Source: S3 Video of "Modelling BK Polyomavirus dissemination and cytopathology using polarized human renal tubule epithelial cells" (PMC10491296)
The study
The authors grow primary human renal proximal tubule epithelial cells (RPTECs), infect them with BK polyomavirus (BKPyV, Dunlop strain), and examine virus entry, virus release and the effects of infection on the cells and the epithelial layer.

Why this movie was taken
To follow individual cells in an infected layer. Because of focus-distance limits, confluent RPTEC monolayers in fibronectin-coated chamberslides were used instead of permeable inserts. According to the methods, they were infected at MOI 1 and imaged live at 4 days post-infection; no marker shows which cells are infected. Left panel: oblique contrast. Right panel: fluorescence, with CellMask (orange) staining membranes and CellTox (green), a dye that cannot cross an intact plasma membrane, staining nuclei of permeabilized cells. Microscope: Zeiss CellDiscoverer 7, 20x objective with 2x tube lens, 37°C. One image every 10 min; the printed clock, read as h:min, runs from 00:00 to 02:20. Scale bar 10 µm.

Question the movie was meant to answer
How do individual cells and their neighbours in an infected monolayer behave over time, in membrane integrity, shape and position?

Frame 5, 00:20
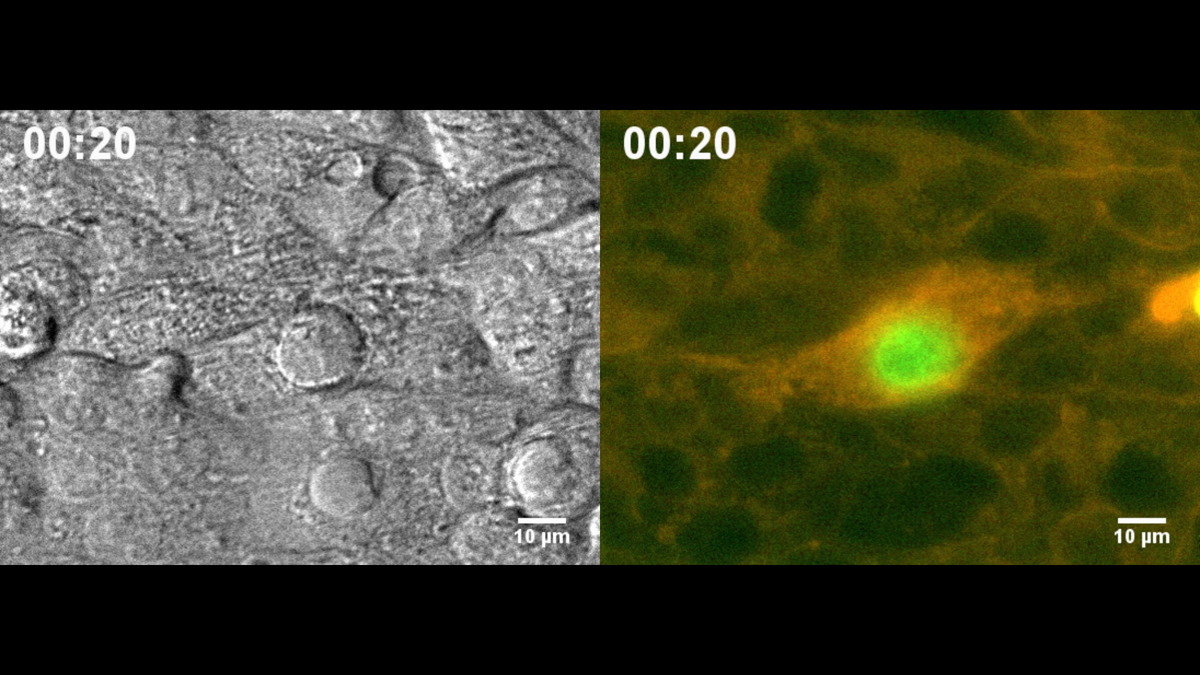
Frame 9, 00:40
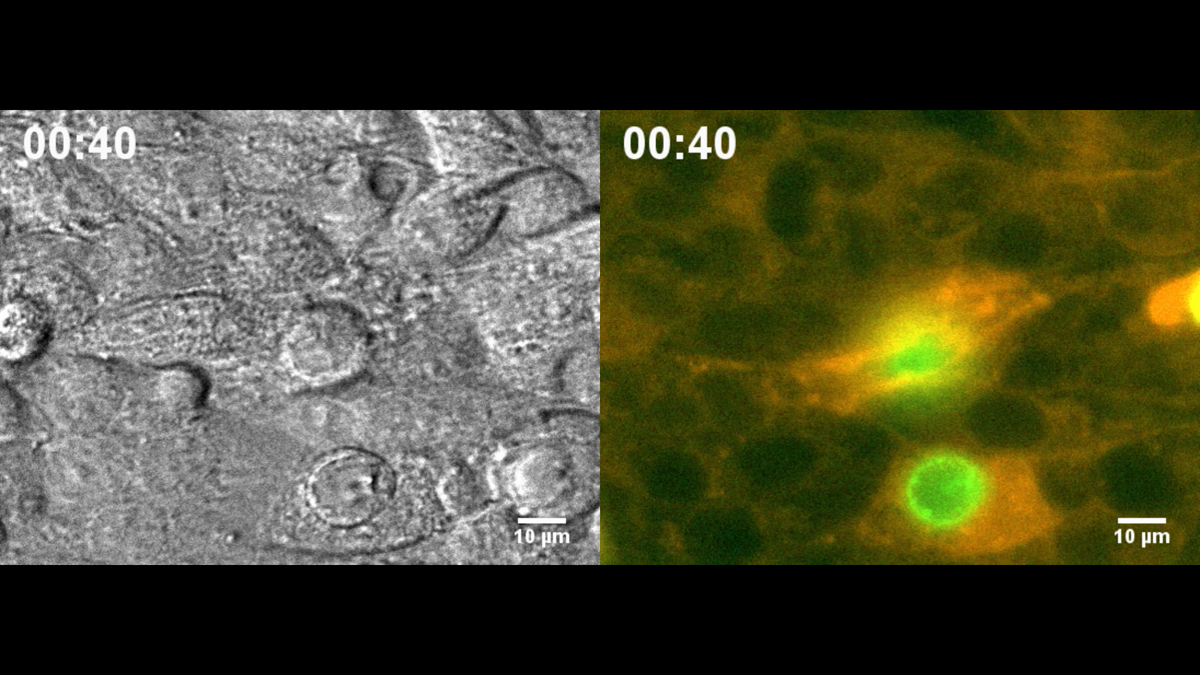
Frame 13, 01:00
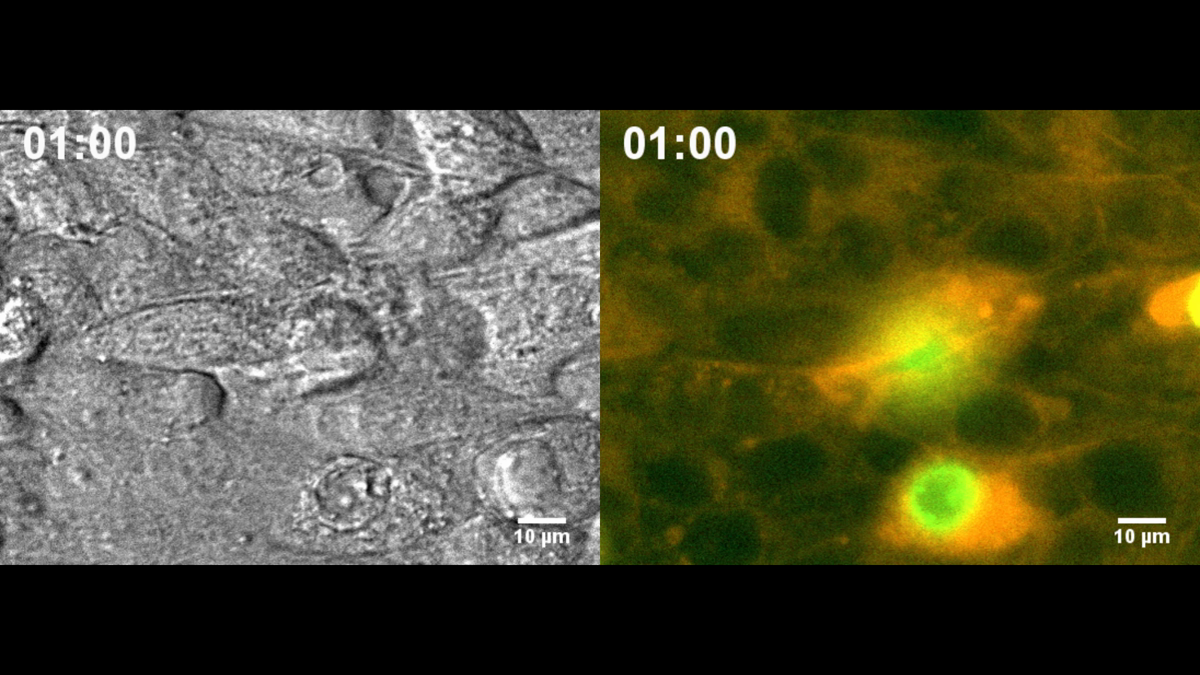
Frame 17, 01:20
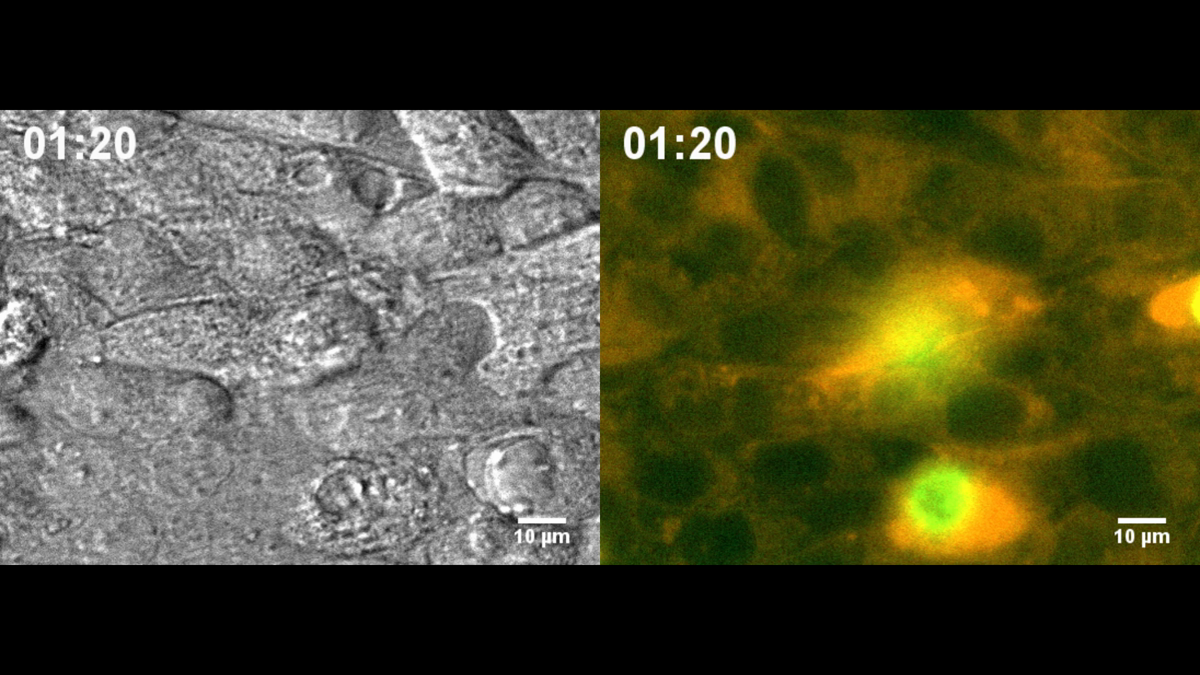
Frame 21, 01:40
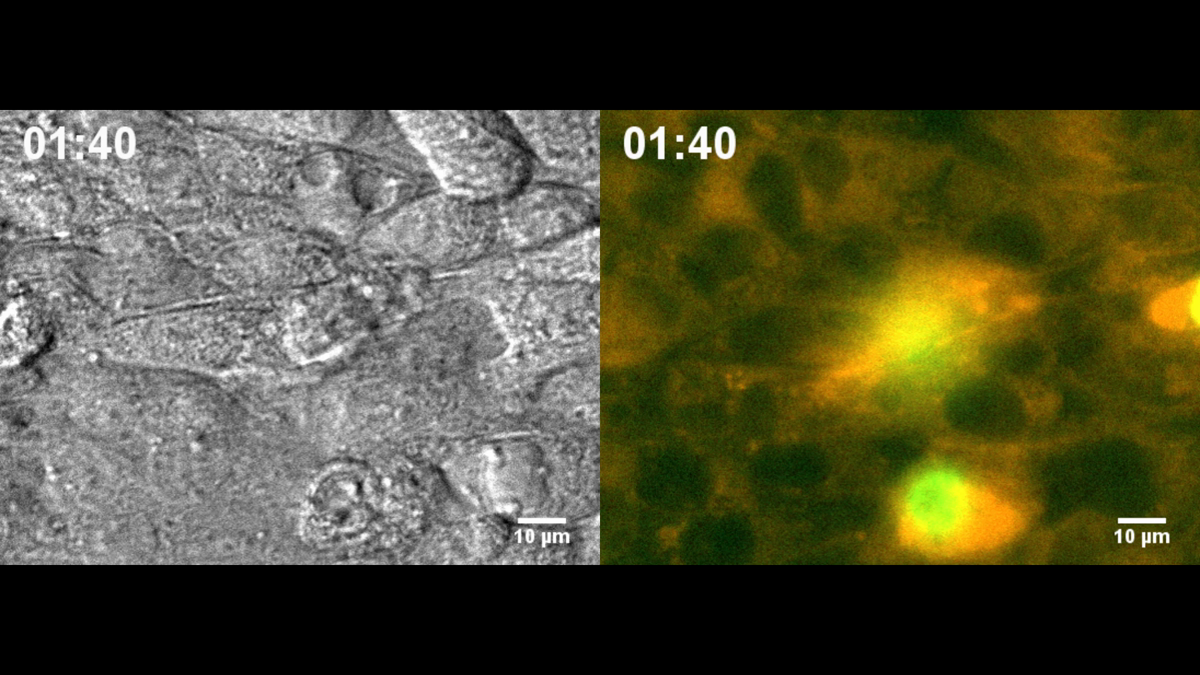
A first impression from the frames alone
Two cells with the same pre-lytic sequence have different nuclear fates: one CellTox signal becomes a halo, the other stays compact. Seen: the first nucleus is compact at 00:20, patchy and hazy by 00:40, and a broad halo without a nuclear outline by about 01:20. The second keeps a bounded, bright nucleus to 02:20, about 100 min after opening, with only a softened edge late. The first corpse's granular mass stays sharp in oblique contrast while its CellTox blurs. Inference: this mismatch allows for DNA spilling from a ruptured nucleus as well as the corpse being lifted. If nuclear rupture is variable, it could affect whether nuclear progeny are freed at once or stay trapped in a corpse; virus is not visible here.

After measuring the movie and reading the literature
One dying cell lifts off, blurring its nucleus
Of two kidney cells whose membranes fail one after the other, the first seems to be squeezed up out of the layer, so its dye-stained nucleus blurs because it is out of focus, while the second stays bounded and softens only late; nothing in the movie specifically shows that a nucleus burst.

Two cells in an infected kidney layer open about 20 min apart. In both, the nucleus and granules change and faint CellTox appears one frame before the nucleus lights up. Then they differ as the first reader said, 1 of 2 becoming a wide haze. After rough separation of the dyes, the first nucleus loses edge slope within 20 min (0.038 to 0.023) and ends wider; the second falls from 0.059 to 0.033 over 100 min, with clipped pixels limiting its reading. The monolayer keeps its fine contrast, so the field did not defocus.

Is the haze spilled DNA or a lifted nucleus? No z-stack or envelope marker exists for this cell, so this is inferred. In CellMask, the first nucleus is a dark window that narrows from 32 to 15 px between 00:20 and 01:00 and then closes. The last sharp CellTox is a sliver inside that slit, surrounded by haze. The corpse's membranes turn hazy by eye, while lines and dark nuclei of neighbours stay or become sharp beneath and beside it. A body squeezed upward would look like this. A control limits the argument: the second corpse's window also closes, later (about 50 to 30 px by 01:20, then lost), although its CellTox stays bounded. Window closure alone is therefore not proof of lifting; the combination with the slit-like remnant and haze is what favours it. The blur fit is consistent but not exclusive, and weaker under the other dye separation.

The reader's main argument was that oblique contrast stays sharp while CellTox blurs. That is true here, but the paper's S4 Fig shows the same mismatch in a z-stack: hazy CellTox at the monolayer plane, granules visible throughout, and most nuclei bounded 10-16 µm higher. The mismatch does not speak for rupture.

The paper already reports this. Fig 8A is this very cell, described as compression followed by upward migration, and Methods define detached cells by an out-of-focus nucleus and retained cells by one in the monolayer plane. The 'two fates' are its detached and retained classes, or one process at two speeds; two cells cannot say which.

Untested: nuclear integrity, infection of these two cells and virus release. Nuclear rupture is known late in adenovirus infection, whereas mouse polyomavirus leaves the envelope intact, so literature does not tip the balance. The observation is real, variable nuclear rupture is unsupported, and the finding is ordinary for this paper.

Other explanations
1. Nuclear rupture with DNA spilling as the main cause of the halo (the reader's reading). For: halo wider than the former nucleus; signal loss at k = 0.65; dim or lobed nuclei in S4 Fig; clumped DNA in detached infected cells, S5 Fig. Against: does not by itself predict the slit-like in-focus remnant or the CellMask haze; no strands or abrupt drop at 10-min sampling. About 7%. A minor breach in addition to lifting is not excluded.

2. Chromatin swelling or softening inside the corpse. Could give a wide soft signal; does not explain the closing slit. About 5%.

3. Drift, global defocus or display artefact as main cause. The monolayer keeps its contrast and the second corpse stays bounded. CellMask bleed exaggerates the halo in raw green. About 3%.

4. Fate or timing: a sub-question of the leading explanation. The second corpse shows window loss and edge softening too, more slowly, which favours one process at two speeds; with 1 cell each and an early end to the movie this cannot be decided.

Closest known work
Nearest: PMC10491296 (source, opened): same cell, same halo, read as upward extrusion, with the out-of-focus nucleus as the criterion for detachment. Left as new: only the measured side-by-side of 2 corpses, which is a detail and not a finding.

PMC11581322 (opened in passages): BKPyV in the same cell type with CellTox time-lapse; lysis precedes vacuolization of neighbours; no passage read addresses halo versus compact nuclei.

PMC11616003 (opened in passages): mouse polyomavirus alters lamins but the envelope stays intact; summarises reported JCPyV envelope destabilisation. No live lysis.

PMC8657697 (opened in passages): late nuclear-envelope lesions and rupture in adenovirus infection, by electron microscopy and dextran entry. Different virus.

PMC10066035 (opened in passages): extrusion of enterovirus-infected cells from colon organoids; live cells there, a permeabilized one here.

PMC5877763 (abstract only): agnoprotein needed for BK release; abstract mentions no corpse imaging.

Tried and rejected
- Raw green mixed dye and CellMask and gave whole-cell areas; replaced by separated CellTox.
- First blur fit hit its limit at sigma 28 px; repeated with wider range and shift search; a larger version returned nothing.
- First monolayer-focus box may have included clock text; repeated on regions chosen to avoid it.
- Dye conservation as a test of spill versus defocus: depends on k and clipping, and spilled DNA would also hold dye.
- Window closure as proof of lifting: the control on the second corpse shows it closing too, so it was downgraded and the probability lowered from 92% to 85%. Values after closure (01:10 on for the first, 01:30 on for the second) sit at the box edge and are not used.
- S1/S2 as repeats: resolution too low.

